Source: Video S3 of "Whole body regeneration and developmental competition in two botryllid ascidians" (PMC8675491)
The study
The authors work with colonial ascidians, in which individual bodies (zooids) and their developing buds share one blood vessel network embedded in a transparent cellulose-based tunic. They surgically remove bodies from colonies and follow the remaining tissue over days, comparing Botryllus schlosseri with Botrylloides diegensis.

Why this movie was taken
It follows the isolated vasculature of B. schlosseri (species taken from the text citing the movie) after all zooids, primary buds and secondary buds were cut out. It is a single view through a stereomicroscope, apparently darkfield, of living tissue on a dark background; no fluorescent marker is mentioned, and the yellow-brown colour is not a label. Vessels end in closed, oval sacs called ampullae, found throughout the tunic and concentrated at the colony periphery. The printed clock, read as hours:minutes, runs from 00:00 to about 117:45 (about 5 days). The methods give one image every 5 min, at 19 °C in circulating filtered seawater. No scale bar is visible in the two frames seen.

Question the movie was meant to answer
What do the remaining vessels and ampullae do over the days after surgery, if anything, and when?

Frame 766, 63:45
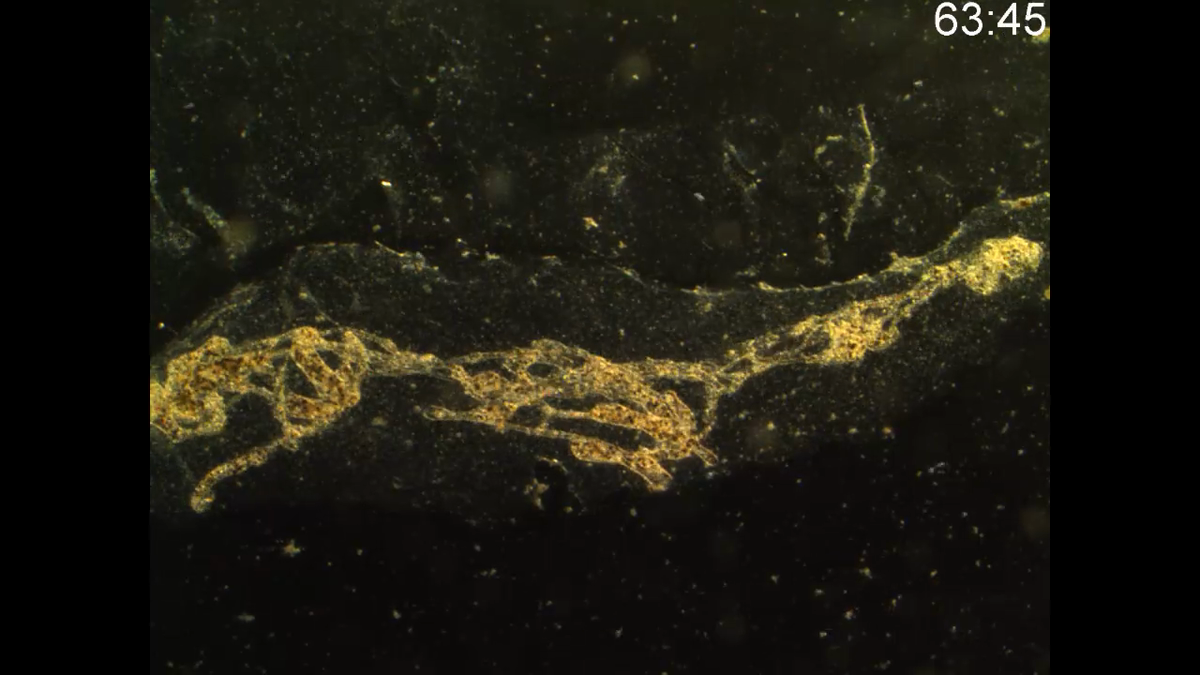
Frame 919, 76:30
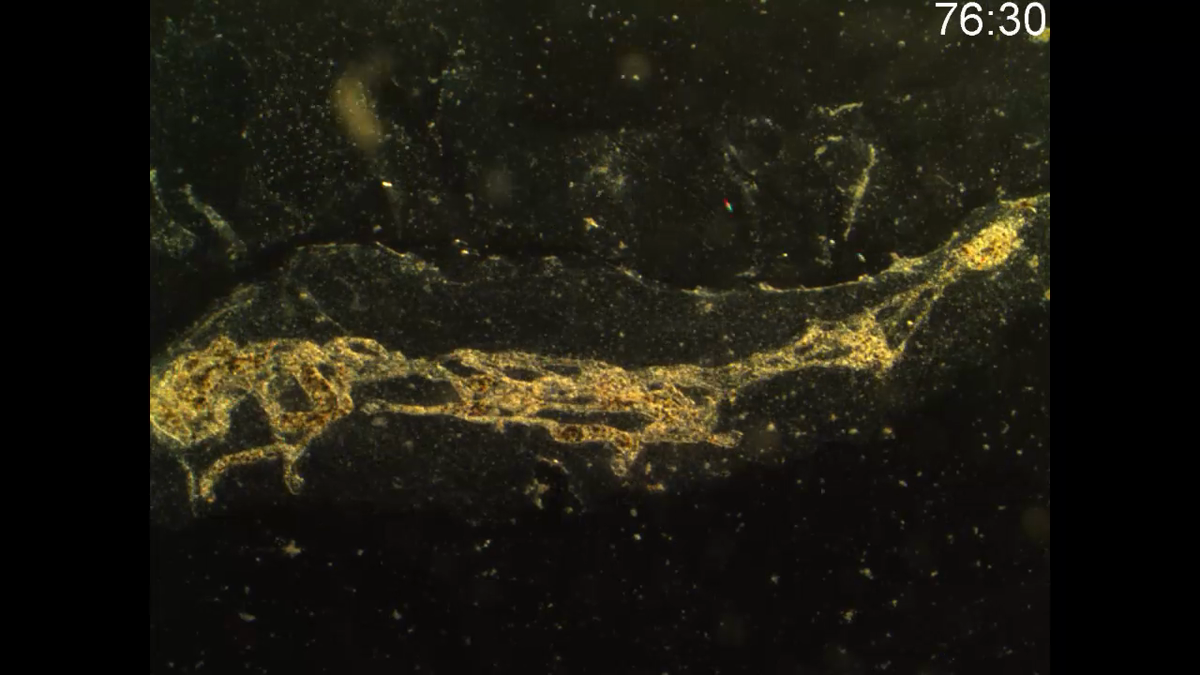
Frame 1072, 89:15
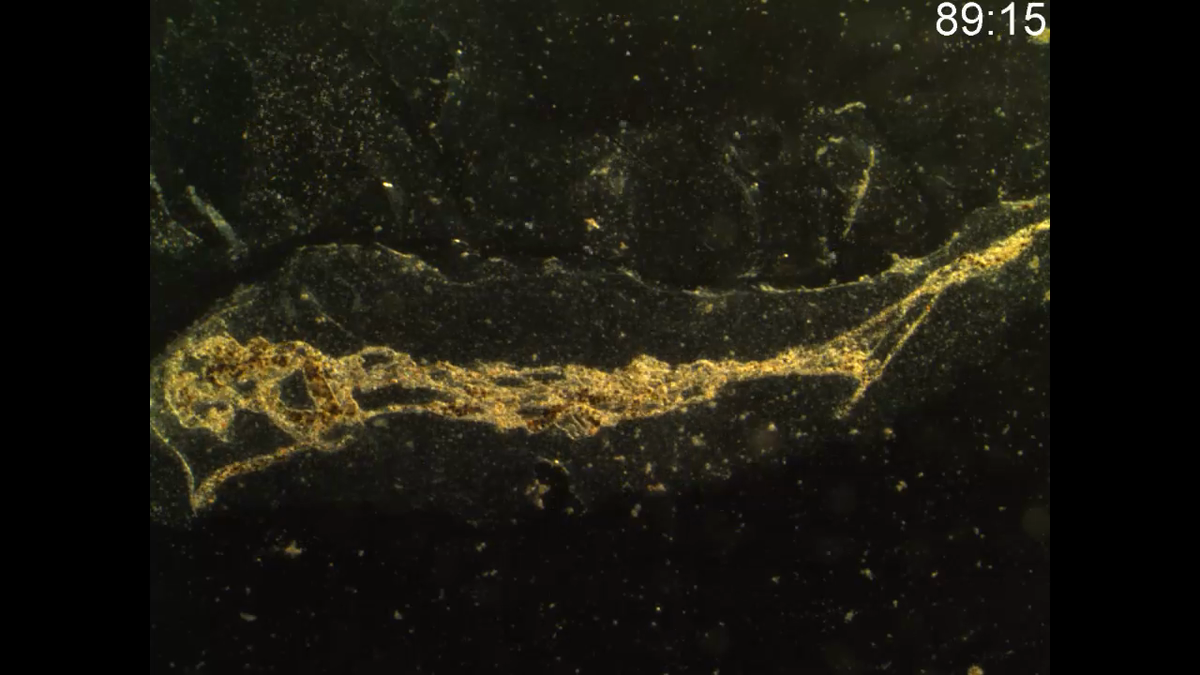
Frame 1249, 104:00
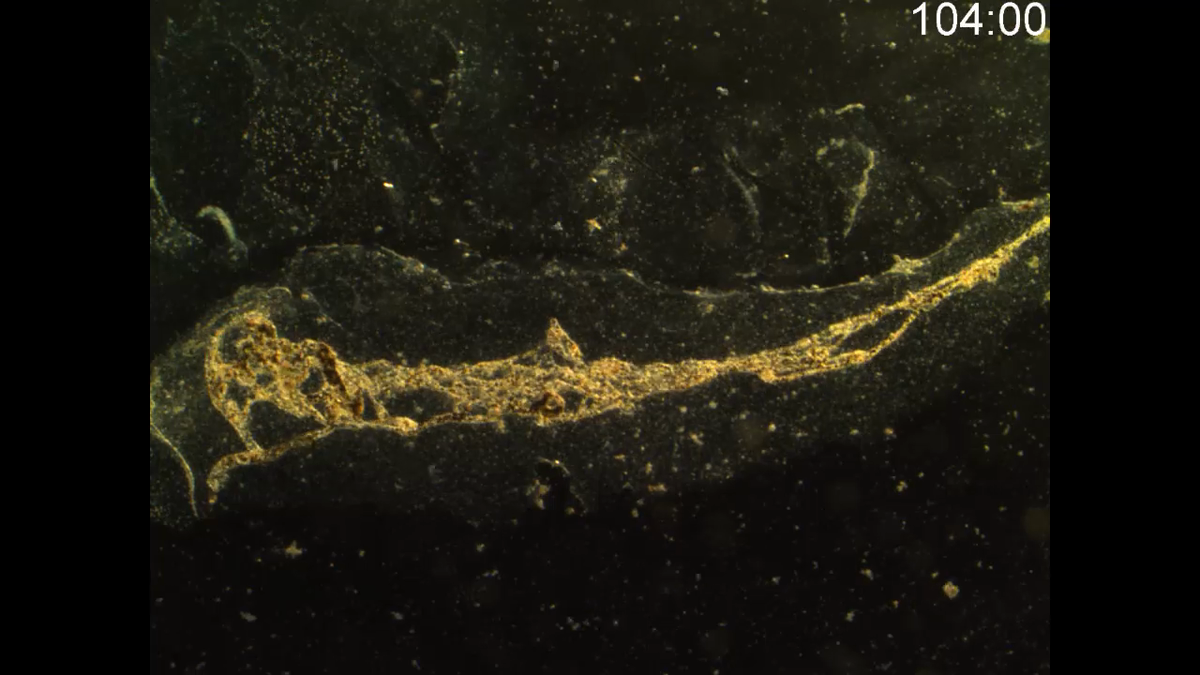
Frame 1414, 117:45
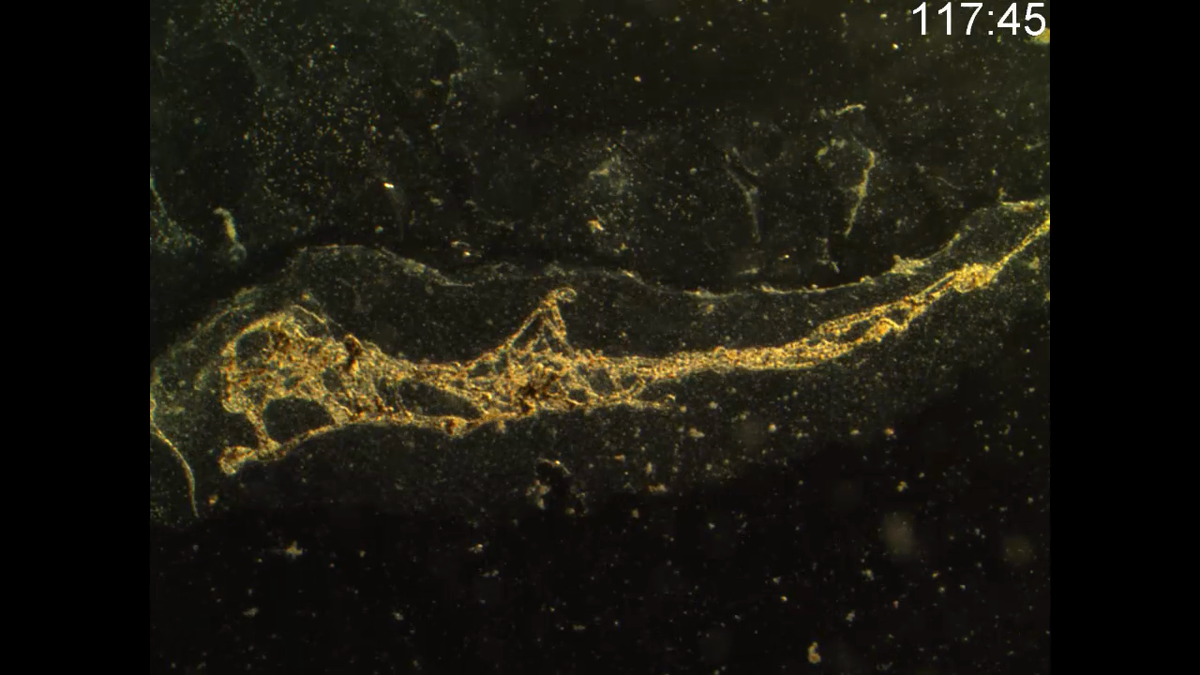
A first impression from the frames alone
One ampulla passes through a sequence: emptied outline, creased loop, dark-rimmed ring, dark clump. Seen: a granular blunt tip pales to a walled outline at about 70-80 h. It then becomes a rounded loop with internal parallel lines like wall folds (about 84-91 h), a ring with a dark rim (about 94-104 h) and finally an irregular dark clump (from about 107 h). The notes mention the loop and ring but not the possible folding or the end state. Inference: this may be stepwise involution of a single ampulla, with emptying, wall buckling, and then compaction or clearance. A bud-like vesicle is less likely because the ring does not enlarge or acquire visible organization.

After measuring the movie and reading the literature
Emptied vessel tip swells, creases, shrinks beside pigment
In a sea-squirt vessel network left without bodies, one blind vessel tip goes pale, balloons into a creased bubble and then shrinks to a small ring inside the network, while the dark clump said to be its remains is mostly pigment that was already in the vessel next to it.

When the bodies of a Botryllus colony are cut away, the vessels left behind first pull back and then re-extend, as the source paper says. This finding concerns one blind vessel tip in one movie, at days 3-5.

What fails comes first. The 'dark clump' is not what the ring turns into. A brown patch of similar size already sits in the adjoining vessel at about 73 h, some 60 pixels from the pale tip, and can be followed as it moves in beside it. It enlarges after 107 h, while a small pale core is still faintly outlined at the end. The rim's darkness on that side is therefore largely neighbouring pigment; a crescent on the other side may belong to the tip's cap. Nor is the ring distinctive in a single frame: an automatic score often ranks it as ordinary mesh texture.

What holds is the tracking. The tip is already pale by 60-65 h. The outline, the loop with parallel lines (87-92 h) and the ring (97-106 h) are one continuous object, with fixed debris moving at most 2 pixels.

Its size does not follow simple involution. Hand outlines rise from about 300 to 1000-1100 square pixels by 83-90 h, then fall to 300-500 by 108-117 h. Two automatic outlines confirm the swelling, and a fall by 101 h. After 105 h they disagree: one continues down to about 255 before becoming unstable, the other jumps outward, probably onto surrounding vessels. The late size is thus less secure.

Four pale tips were looked at in this movie. All have partly lost blood colour at some time, but only one gives the loop and ring; one is drawn in without a ring, one joins a neighbour, and one was not followed to its end. The four other movies show no case, though none is a fair test.

The best account, at about 60%, is mechanical: a partly emptied tip is drawn in and its slack wall folds. The folds and the pulling are inferred. Superposed walls seen end-on remain the main rival. A mesh hole is less likely because the ring interior is brighter and yellower than the real hole beside it. A bud is unlikely: after swelling the object shrinks, and the authors found 0 zooids in 128 colonies and no vesicles up to 96 h. Depth, cell death and clearance cannot be tested here.

Regression, constriction and later pigmentation are in the source paper, and drug-induced regression is described elsewhere. What remains new is one tip's swell-crease-shrink sequence, with its proposed end state removed.

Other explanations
(a) End-on or overlapping view: tip tilts towards the camera and overlaps other vessels, so superposed walls give the ring and lines. ~24%. For: single plane, ring-like mesh texture is common, and the bright-wall outline fails late. Against: smooth swelling then shrinking over tens of hours.
(b) Tunic island or closing mesh hole. ~8%. For: a real hole sits beside it at 1144-1276. Against: ring interior (68-73, R-B 49-54) is brighter and yellower than that hole (39-43 / 19-24 at 1180-1204); walls trace to the blind tip.
(c) Bud-like double vesicle. ~3%. For: two concentric walls at 1216-1252, and it does enlarge first. Against: it then shrinks; the authors report 0 of 128 zooids and no vesicles to 96 h; Video S4's bud grows. S4's fixed samples stop at 96 h, before the clearest ring, and no sample is of this tip.
(d) True compaction of the ampulla into a dark clump. ~4%. Against: pre-existing neighbouring patch; pale core still outlined.
(e) Imaging artefact. ~1%: drift and splice excluded.

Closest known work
PMC8675491 (opened; source): nearest; same movie, tissue-wide regression, constriction and pigmentation. Left as new: only the empty-swell-crease-ring sequence of one tip.
PMC8060491 (opened), Vascular Aging in Botryllus: BAPN-induced global vascular regression at 16 h, attributed via Rodriguez 2017 to extrusion and apoptosis of some vascular cells. Same: ampullar vasculature regresses. Differs: drug trigger, bed-level measure, no folding or ring. Lead for mechanism only; Rodriguez 2017 was not found, so not read.
PMC4173039 (opened): ampullae are contractile and blind-ended and shrink when punctured; no such sequence in the passages read.
PMC7477574 (abstract only): B. diegensis regeneration from vessels, contrast for the vesicle rival.

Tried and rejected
Closed-ring score: not consistently above mesh texture. Texture change as flow proxy: no difference, and 15 min sampling is too coarse. Darkest-annulus radius before 1180: no stable rim, so rim darkness from 94 h was not measurable. Automatic outlines: agree on swelling, disagree after ~105 h; bright-wall version gives 1142-1285 px2 there. Random vessel points gave areas of 280-900 px2 with large scatter, so a single area value is not diagnostic; only the trend with tracking is. Full-tip control: 3 of 4 readings bright (1.19-1.34), but the fourth (1090) read 0.34, probably placed off the tip. Literature searches for single-ampulla involution: none found, open papers' titles and abstracts only.

